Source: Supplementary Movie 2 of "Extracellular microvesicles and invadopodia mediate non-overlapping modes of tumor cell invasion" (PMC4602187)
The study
The authors grow invasive human tumor cells, mainly the LOX melanoma line, on gelatin layers that differ in thickness and stiffness, and ask how the physical properties of the matrix and Rho-family GTPase signalling affect the way cells invade.

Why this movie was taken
It is the live view of invasion in the thick, deformable condition (2% gelatin, crosslinked, more than 20 µm deep); a companion movie shows cells on a thin, firm layer. No inhibitor or mutant GTPase is mentioned. Melanoma cells transiently express cytoplasmic mCherry, which fills the cell body (red, orange where it overlaps green). The matrix is FITC-labelled gelatin (green); its brightness reports where labelled gelatin is present. Single panel, spinning-disk confocal fluorescence, one image every 30 s; the printed clock runs from 0.0 to 97.0 min. No scale bar is visible in the frames supplied.

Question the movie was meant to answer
What shape and surface behaviour does a cell show in thick, deformable gelatin, does it move, and does the surrounding labelled matrix change over time?

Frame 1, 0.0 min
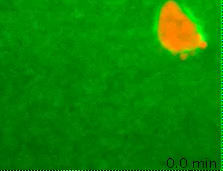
A LOX melanoma cell sits in a deep, soft bed of crosslinked gelatin, and the experiment asks how it invades when the matrix can yield. Invasive tumor cells in general have two broad options. They can build actin-rich invadopodia that deliver proteases such as MT1-MMP and dissolve the matrix locally, or they can round up and use Rho/ROCK-driven actomyosin contraction to raise internal pressure, so that membrane detaches from the cortex and balloons out as blebs. Soft, thick surroundings probably favor the second, but neither Rho activity nor myosin is reported here.

At the start the cell is compact and teardrop-shaped, with no lamellipodium or long, thin extensions. Cytoplasmic mCherry fills several small, rounded knobs clustered at its broad end, as expected of blebs; only their growth and retraction over the next minutes can confirm that. FITC-gelatin is brighter along both flanks, so labelled matrix is concentrated against the cell, probably because the cell has pushed or pulled it into a denser layer, although gelatin bound to the cell surface would look similar. Away from the cell the gelatin is continuous, with no cleared track or hole that would record earlier degradation. Whether the cell moves cannot yet be judged.

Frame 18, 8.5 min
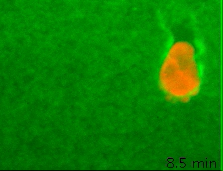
The melanoma cell is migrating broad end first, by about two-thirds of its length in 8.5 min, and blebbing concentrates at that leading end. The knobs seen at the start were indeed blebs: they enlarge into big lobes by 3 min, and by 5.5 min the body has filled the space they occupied. A new set then forms at the front and shrinks to small knobs by 8.5 min. At 3–4 min a band of labelled gelatin separates body from lobes, so the cell is probably squeezing through a constriction, with contraction driving cytoplasm forward. The rear advances fast until about 4 min, then slows as the body rounds out ahead.

The cell leaves a dimmer channel bordered by bright gelatin walls. Because these walls stay behind as the cell slides past, gelatin merely carried on its surface is now less likely. Displacement and compaction fit best, though proteolysis could contribute to the channel.

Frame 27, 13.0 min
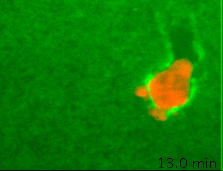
The melanoma cell keeps invading by blebbing, but more slowly, and it is turning: its front swings sideways out of the line of its channel while its narrower rear is still inside. The rear barely advances until 10 min, then speeds up and ends about a quarter of a cell length further on, while the front gains more. New blebs cluster on the side it is turning toward. One appears there at 9 min and has shrunk by 10 min, a cycle typical of blebs in other cells; larger ones follow by 13 min.

From about 10 min, labelled gelatin builds into a bright rim between the body and these blebs, so blebs seem to push through weak points before the body follows. The rim could form because the advancing body compresses gelatin or because retracting blebs pull it inward. The channel walls dim once the cell has passed, by more than the slow field-wide loss of FITC signal, probably as compression partly relaxes, yet the channel stays open, so deformation is lasting or some gelatin was removed.

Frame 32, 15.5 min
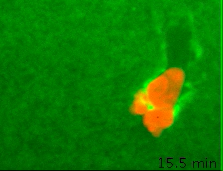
The melanoma cell commits its cytoplasm mainly to one of its competing blebs and pours forward through it. By 13.5 min the body joins the front bleb through a short neck. That bleb swells into a broad lobe by 15 min and sprouts a fresh bleb at its tip by 15.5 min, while the body behind narrows and the rear slips forward by about a sixth of a cell length. Transfer of mCherry-filled cytoplasm through a pore fits pressure-driven flow, probably from actomyosin contraction. Bright gelatin flanks both sides of the neck, so the matrix seems to form a constriction.

The side blebs do not disappear. They multiply and merge into a cluster about half the size of the front lobe, overlapping labelled gelatin that has not been cleared from their path. The front lobe is growing faster, so the turn is so far milder than those side blebs suggested. Along the opposite flank, the gelatin rim stays behind as the body pulls away from it, supporting lasting compaction over gelatin stuck to the cell, though local proteolysis at the pore remains possible.

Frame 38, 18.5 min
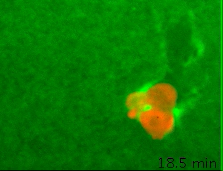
The melanoma cell pulls its tail out of the old channel, but net advance stalls as it straddles a gelatin obstacle and splits its cytoplasm between two lobes. The front lobe fills until about 16.5–17.5 min while the rear narrows and withdraws. From 17.5 min the rear rounds up, and by 18.5 min the front lobe has shrunk. The leading tip ends barely ahead, so the cell is shorter. Over the same time the side cluster nearly doubles by 18 min, so cytoplasm leaving the body is feeding both routes, and some has probably flowed back from the front lobe.

A dense spot of labelled gelatin holds its place between body, front lobe and side lobe but becomes smaller, while gelatin opposite condenses into a wedge in the cleft. The neck scarcely widens, so rapid proteolysis there is unlikely. Small blebs on the side lobe come and go within about a minute, so the cell probably keeps probing under pressure.

Behind the tail, gelatin closes over much of the newly vacated space, consistent with partial elastic recoil.

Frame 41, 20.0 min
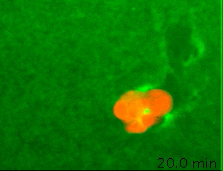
The melanoma cell abandons its stalled front lobe and sends its cytoplasm down the side route instead. By 19.5 min the side lobe, still growing, has become larger than the shrinking front lobe; by 20 min the side lobe is about twice the front lobe and the largest part of the cell, and a fresh bleb bulges between the two. The rear stays rounded, then slips slightly toward the new side. Shrinkage in one lobe alongside filling of another fits cytoplasm redistributed under shared pressure. mCherry brightens throughout the cell while the gelatin pattern stays sharp, so that brightening is probably a change in illumination, but the areas of the lobes change independently of it.

The dense gelatin spot shifts only slightly and becomes smaller, now ringed by cytoplasm like a pillar the cell flows around; compression or proteolysis could explain its shrinkage. As the front lobe withdraws, the opposite gelatin wedge shifts inward, and most of the vacated space refills with labelled matrix, suggesting largely elastic displacement there rather than digestion.

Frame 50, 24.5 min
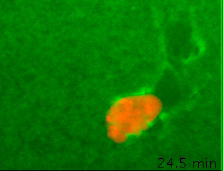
The melanoma cell completes its change of route: the abandoned front lobe empties and the side lobe becomes the new body. By 21 min, that lobe and the bleb beside it have merged; the old front lobe dwindles to a knob and is absorbed by 22 min. The rear slips forward early, pauses until about 23 min, then advances again, leaving the cell a broad oval. Small blebs return at the new front from 22–23 min, and a larger cluster bulges there by 24.5 min, so blebbing again marks the direction of travel. Pressure-driven flow probably continues. mCherry looks patchy from 23.5 min because the signal, saturated from about 20 to 23 min, drops back into range; the mCherry-poor zones were probably there already, inside the cell.

The gelatin pillar, no longer encircled, persists on the cell's flank and is nudged outward as the body fills, favoring compression over digestion for its earlier shrinkage. Bright gelatin also lines the opposite flank. Dim pockets remain where the rear and front lobe withdrew, so elastic refilling is incomplete here; slow relaxation, lasting compaction or local proteolysis could explain this.

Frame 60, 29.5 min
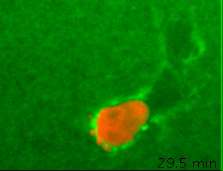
The melanoma cell creeps forward as a smooth oval, because its new blebs extend through the gelatin but don't yet take the body with them. The bleb cluster at the front is absorbed by 25.5 min, and fresh round blebs form beside it by 26 min. From 27 min blebs protrude beyond a thickening gelatin rim, including one at 28.5 min joined to the body by a faint, narrow bridge; only small knobs remain by 29.5 min. Narrow pores probably limit cytoplasmic flow, while retracting blebs or the advancing body concentrate labelled gelatin into the rim.

The rear slips forward about a fifth of a cell length, fastest toward the end, leaving a larger dim pocket. Gelatin at the pocket's mouth follows slightly, suggesting partial recoil or traction. The pocket's persistence still allows some proteolysis.

Two rounded mCherry-poor zones sharpen inside the cell and persist, so they are probably internal compartments, perhaps nucleus or vacuoles.

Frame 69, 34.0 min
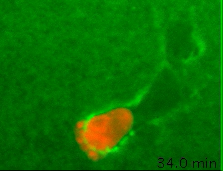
The melanoma cell keeps advancing behind repeated rounds of blebbing, and by the end its separate blebs crowd into an almost continuous cap at the front. Blebs enlarge at 31 min, then a round one stands out beyond the gelatin rim at 32 min and shrinks within about 30 s, consistent with rapid cortical re-contraction. Body and rear move forward about a quarter of a cell length, so these retractions do not cancel progress.

The front rim of labelled gelatin advances with the body, and a bright gelatin spot on the flank travels almost as far as the rear. Some gelatin is therefore dragged or carried by the cell, qualifying my earlier preference for compaction alone, although the opposite channel wall largely stays behind. Only about a quarter of the newly vacated space is clearly dim; the rest is close to undisturbed gelatin or lined by the bright walls, so the matrix follows the rear closely here. The older pocket farther back stays dim, so recoil is uneven and proteolysis there is still possible.

A broad mCherry-poor zone becomes clearer toward the rear, perhaps the nucleus, while smaller zones persist ahead of it.

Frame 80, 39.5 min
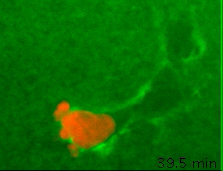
The melanoma cell moves in two steps: its front breaks past the gelatin rim first, and its rear follows. The cap separates into distinct blebs by 35 min, and by 37 min the body has advanced into the bleb zone. The rear barely moves until 37.5 min, then slips quickly, ending about a quarter of a cell length ahead. Late rear contraction could drive this, or the rear could simply follow once the front has room. The front bends back toward the opposite flank, where the largest bleb bulges by 39.5 min.

The continuous rim between body and blebs breaks into patches by 37–38.5 min, so the matrix was probably spread or pushed aside, though proteolysis could have helped. Flank gelatin thickens, then lags as the rear passes. Behind the rear, this gelatin is drawn out into a strand running back to a bright knot, and the strand thins from about 38 min, so it is probably under tension. The dim channel beside it is narrow.

A mCherry-poor zone sharpens near the front by 38.5 min but is indistinct at 39.5 min, making my nuclear assignment less secure.

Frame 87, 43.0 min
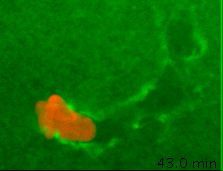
The melanoma cell settles on one bleb-built path and squeezes through a gelatin constriction. The flank bleb retracts by 40 min, while the blebs on the side toward which the front is bending divide and regrow. By 42 min they have merged into a broad front lobe continuous with the body, making the cell longer and waisted. The rear only creeps until 42.5 min, then slips quickly, ending about a quarter of a cell length ahead. This again fits cytoplasm being pressed forward before the rear follows.

Bright gelatin on both sides of the waist stays nearly in place as cytoplasm passes, and the gap between the two sides widens, so the matrix is a yielding constriction rather than cargo here. Behind the cell, the thinned gelatin strand parts between 39.5 and 40 min and the gap persists. Its bright knot then springs back along the track, away from the cell, by about a sixth of a cell length within 2 min. Recoil on parting shows the strand was under tension, so the cell had been pulling on the matrix; mechanical rupture is likely, perhaps after proteolytic weakening.

A mCherry-poor zone appears in the front lobe at 42–42.5 min, then fades, so its identity remains unclear.

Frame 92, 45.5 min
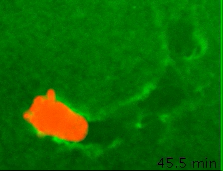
The melanoma cell pulls its rear further through the constriction and inflates its front lobe, then resumes blebbing from the leading edge. The rear slips about an eighth of a cell length by 43.5 min and then stalls. As the tail tapers, the front rounds out by 44 min, again fitting cytoplasm pressed forward. Small blebs crown the front from 44.5 min, and by 45.5 min one has become a short finger with a rounded tip, probably shaped by a narrow opening in the gelatin.

The waist smooths but the flanking gelatin persists as bright bands, so the constriction probably yields mechanically. The vacated channel stays dim, showing little recoil.

After 44 min the tail becomes blunt and broad without retreating. Cytoplasm may flow back, but mCherry brightens cell-wide within 30 s, too fast for new expression, so a shift in depth or exposure could contribute. This brightening hides the rounded mCherry-poor zone seen in the front lobe at 44 min.

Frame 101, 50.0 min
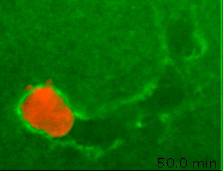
The melanoma cell brings its rear up behind a front that gains only about half as much, becoming a shorter, rounder body encased in compacted gelatin. The finger-like bleb shortens by 46 min, and by 50 min the body has advanced to about where its tip had been, so this bleb probably helped open a path. Rear and front both stand nearly still until 47 min; the rear then slips about a fifth of a cell length by 49 min and pauses, while the front edges forward with it, fitting cytoplasm being pressed forward.

New blebs, including a pair beyond the rim and one on the flank at 48.5 min, stay small; only two faint knobs remain at 50 min. Meanwhile the patchy gelatin merges into an almost continuous shell around the front and flanks but not the rear. Forward compression, inward pulling by retracting blebs, or both could build it, and it may now limit bleb growth.

The channel lengthens but stays dim, leaving proteolysis possible. mCherry dips briefly at 46 min, is bright again at 47–49 min and falls at 50 min while the gelatin pattern stays sharp, favoring illumination over focus; a rounded mCherry-poor zone shows from 46 min until about 48 min.

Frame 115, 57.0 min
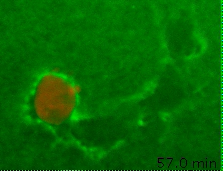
The melanoma cell abandons its old leading flank and turns toward the inner side of its curved track, rounding up as it redirects. It draws away from that flank fastest around 51–52.5 min, while the opposite end and rear shift together by about a quarter of a cell length. Blebbing accompanies the turn rather than clearly preceding it: a small bleb sits on the inner shoulder at 51 min, small blebs ring the new front at 52.5 min, and a larger one stands beyond the gelatin rim on the inner shoulder by 54 min, multiplies into a cluster by 56 min and shrinks by 57 min. The body has not followed it through, so the compacted rim probably restricts flow into these blebs.

On the abandoned side, the shell stays behind as a row of bright clumps separated from the cell by a dim gap. This shows compaction that outlasts contact, rather than gelatin carried on the membrane; the clumps may be moulded by earlier blebs. Behind the rear, gelatin only partly refills the vacated space. The body's mCherry fluctuates, dimming, recovering and dimming again while the gelatin is steady, so changing illumination is likelier than lost cytoplasm.

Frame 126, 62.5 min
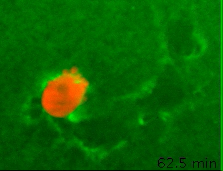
The melanoma cell breaks through its compacted gelatin shell and starts pressing its body into the openings its blebs have made. Between 58 and 59 min, two groups of blebs protrude beyond the rim, and the continuous gelatin there becomes patchy. By 60 min a large bleb on the inner side is broadly joined to the body, which then lengthens toward it. The rim was therefore only a temporary barrier. Blebs probably exploited weak points, with pressure widening them, though proteolysis could have helped. A gelatin patch remains between the two routes and is partly enclosed by cytoplasm at 62.5 min, when fresh small blebs crown the front.

The rear pulls away from the abandoned side, mostly after 60.5 min, shifting about a sixth of a cell length and enlarging the dim pocket there. The shell clumps fade but stay behind, suggesting partial relaxation, while the gelatin wedge at the inner rear holds its place as the body slides past. mCherry brightens abruptly after 61.5 min, again likelier focus or exposure than new protein.

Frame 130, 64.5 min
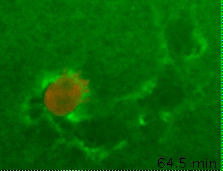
The melanoma cell fails to hold the openings it had begun to enter: its body rounds up behind the gelatin rim while the blebs beyond it turn over quickly. The blebs crowning the front have nearly vanished by 63 min. By 63.5 min a large one balloons past the rim, and by 64 min it has shrunk as another lobe swells on the inner side. By 64.5 min these rounded lobes have given way to narrow, pointed processes that still reach beyond the rim, with bright gelatin between them. These cycles of 30–60 s fit pressure-driven expansion followed by cortical re-contraction, and the processes are probably held in narrow gelatin pores.

The body's broad shoulder withdraws and labelled gelatin again separates body from blebs, so my earlier view that the rim was only a temporary barrier was premature. Its return also argues against lasting digestion there. The rear slips forward only slightly, while the inner gelatin wedge stays put.

mCherry fluctuates cell-wide without any matching change in the gelatin, so illumination rather than focus is the likely cause, and two mCherry-poor zones persist, supporting real internal compartments.

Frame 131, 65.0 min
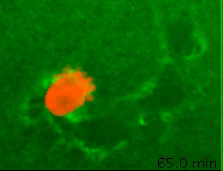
The melanoma cell starts another round of blebbing within 30 s, again along the front and inner shoulder. Where narrow, pointed processes stood at 64.5 min, rounded blebs now form a crowded fringe, and small ones also appear on the shoulder next to the bright flank gelatin. The front moves forward by about a tenth of a cell length while the rear stays in place, so the cell has extended its front without moving its whole body. Renewed pressure against a weakened cortex probably drives this, with the many small blebs sharing the outflow.

mCherry rises nearly threefold throughout the cell while the gelatin does not change, which points to illumination rather than a focus shift. Faint blebs are therefore easier to see, so part of the apparent extension may be brightness alone.

Labelled gelatin still shows between several blebs, but the rim is now largely overlaid by mCherry, so its apparent loss is not evidence of digestion. Both mCherry-poor zones persist.

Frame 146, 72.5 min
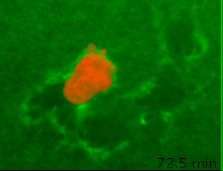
The melanoma cell now gets its body into the zone its blebs had probed, and its direction settles on the front rather than the inner shoulder. The front blebs are distinct at 66 min, and by 67.5 min the body has taken over much of their space. Meanwhile a large round bleb on the inner shoulder, apparently joined only by a narrow neck, is gone by 69 min without drawing the body after it. The failed entry I described at 64.5 min was therefore only a delay.

The rear creeps until 70 min, then speeds up, ending over a third of a cell length ahead. As it does, the front broadens, a waist forms between bright gelatin flanks, and new blebs crown the tip, consistent with contraction pressing cytoplasm forward.

A thin gelatin rim re-forms around the advancing front, probably by compression. The inner wedge, previously stationary, now follows the rear and stretches into a strand, suggesting adhesion or recoil. The vacated pocket stays dim, so proteolysis remains possible.

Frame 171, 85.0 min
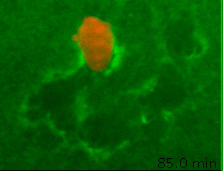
The melanoma cell breaks through its compacted gelatin rim by inflating a single large front lobe, then draws its rear after it. Until 79 min the body creeps forward while the rim thickens around its front, and small blebs protrude beyond it. The rear then slows. Between 81 and 83 min cytoplasm fills a broad lobe beyond the rim, leaving a waist between two bright gelatin masses. By 85 min the front has scarcely gone farther, but the rear has slipped about a quarter of a cell length and tapers within this collar. The order again fits pressure-driven outflow followed by rear withdrawal.

The rim opens at the front while its flanks stay bright and nearly fixed, so it was probably split or spread mechanically, though local proteolysis may have weakened it. Gelatin trailing the rear detaches after about 79 min and slips back, favoring temporary adhesion or traction over simple recoil. Most of the space the cell has just left returns close to the level of undisturbed gelatin, so the matrix largely springs back here, while the older pocket beside it stays dim.

A rounded mCherry-poor zone near the front at 79–81 min appears in the new lobe at 83 min, so an internal compartment probably passed through.

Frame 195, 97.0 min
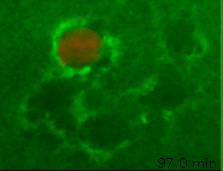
The melanoma cell abandons the front lobe it had just inflated, rounds up and shifts sideways by about a third of its length. Blebs gather on the new side first, the largest there at 87–88.5 min, but they shrink by 91 min as labelled gelatin thickens into a continuous rim. The rear broadens by 87 min, probably as cytoplasm flows back, then leaves its collar mainly after 91 min. Blebbing does not stop: small blebs reappear at 93.5 min and a larger cluster protrudes at 95.5–96 min, where the rim ends next to the gelatin tongue, and shrinks to small knobs by 97 min. The compacted rim may therefore confine blebs to its open edge.

By 97 min the rim stands off the withdrawn front, and the collar stays behind across a dim gap, so compaction outlasts contact. The gelatin tongue beside the old waist is displaced as the cell turns against it, showing mechanical deformation. mCherry dims late and the profile shrinks, so the cell may be partly leaving focus, although the gelatin stays sharp.

The track is now uneven: about a quarter of the ground the cell has crossed stays clearly dim, mostly as bright-walled pockets, and the rest holds labelled gelatin again or bright wall. Deformation lasts in the pockets, where some proteolysis cannot be excluded.

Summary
The LOX melanoma cell invades soft gelatin as a compact, blebbing body. Blebs extend through gaps in the matrix, cytoplasm fills one of them into a lobe, and the rear follows, often minutes later. Actomyosin contraction probably supplies the pressure, but neither myosin nor Rho activity was imaged.

The cell leaves its starting site broad end first by 8.5 min. It straddles a gelatin obstacle from 15.5 to 18.5 min, filling lobes on both sides, then empties its front lobe and takes the side route (19–22 min). It squeezes through a constriction near 43 min, rounds up inside a compacted shell at 50 min, and turns from 51 min. Blebs cycle without entry at 64.5 min, but the body advances by 72.5 min. A large front lobe fills at 81–83 min and is abandoned by 97 min, when the cell is round; it still blebs at 95.5–96 min where its gelatin rim ends. Its path curves back on itself, about five cell lengths in all but fewer than two from start to finish.

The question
The movie answers most of the question clearly. The cell stays rounded, oval or lobed, without lamellipodia or long, thin extensions, and blebs repeatedly (0.0, 20.0, 43.0, 62.5, 96.0 min). It moves substantially. The matrix also changes, from continuous gelatin at 0.0 min to bright walls around dim pockets. The track is not dim throughout: at 97 min about a quarter of the ground crossed is clearly dim, and the rest holds labelled gelatin again or bright wall.

The cause of that change is answered only partly. Shifting walls, refilling, and a gelatin strand that parts and recoils at 40 min show that the cell deforms and pulls on the matrix. In the imaging plane the added brightness of the walls is at least as great as the loss in the track, so displacement could account for much of it. The dimmest pockets are about as dark as the cell's own interior, so little labelled gelatin remains in them in this plane, and a single plane of FITC-gelatin cannot exclude proteolysis. On the thin, firm layer of the companion movie, a spread, ragged-edged cell leaves dark patches without such bright walls, so the walls belong to the deformable condition. One cell in each condition, without inhibitors, cannot show that softness causes the difference.

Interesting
1. The cell divides its cytoplasm between competing lobes around a gelatin pillar, then empties one. The front lobe shrinks to less than half its area while the side lobe grows by about 70% in 1.5 min (18.5–20 min). Shared pressure may select the path of least resistance. The switch is clear, the mechanism uncertain. Myosin imaging, local laser relaxation of the cortex and microchannels with unequal openings could test it.

2. The compacted rim may both block and steer the cell. Blebs shrink as it thickens (50 and 91 min), later ones emerge at its open edge (95.5–96 min), and redirection follows, with the overall path curving one way. Confidence is low to moderate, since changing contraction could also alter blebbing. Tracking many cells, mapping local stiffness and cutting the rim by laser would help.

3. The track is a series of dim pockets with bright borders, separated by stretches that refilled, possibly because the matrix relaxes differently where the cell paused and rounded. The pattern is fairly certain; its origin is not. Three-dimensional imaging with embedded beads would measure compaction and recoil, while protease inhibitors and a cleavage-sensitive gelatin would reveal digestion.

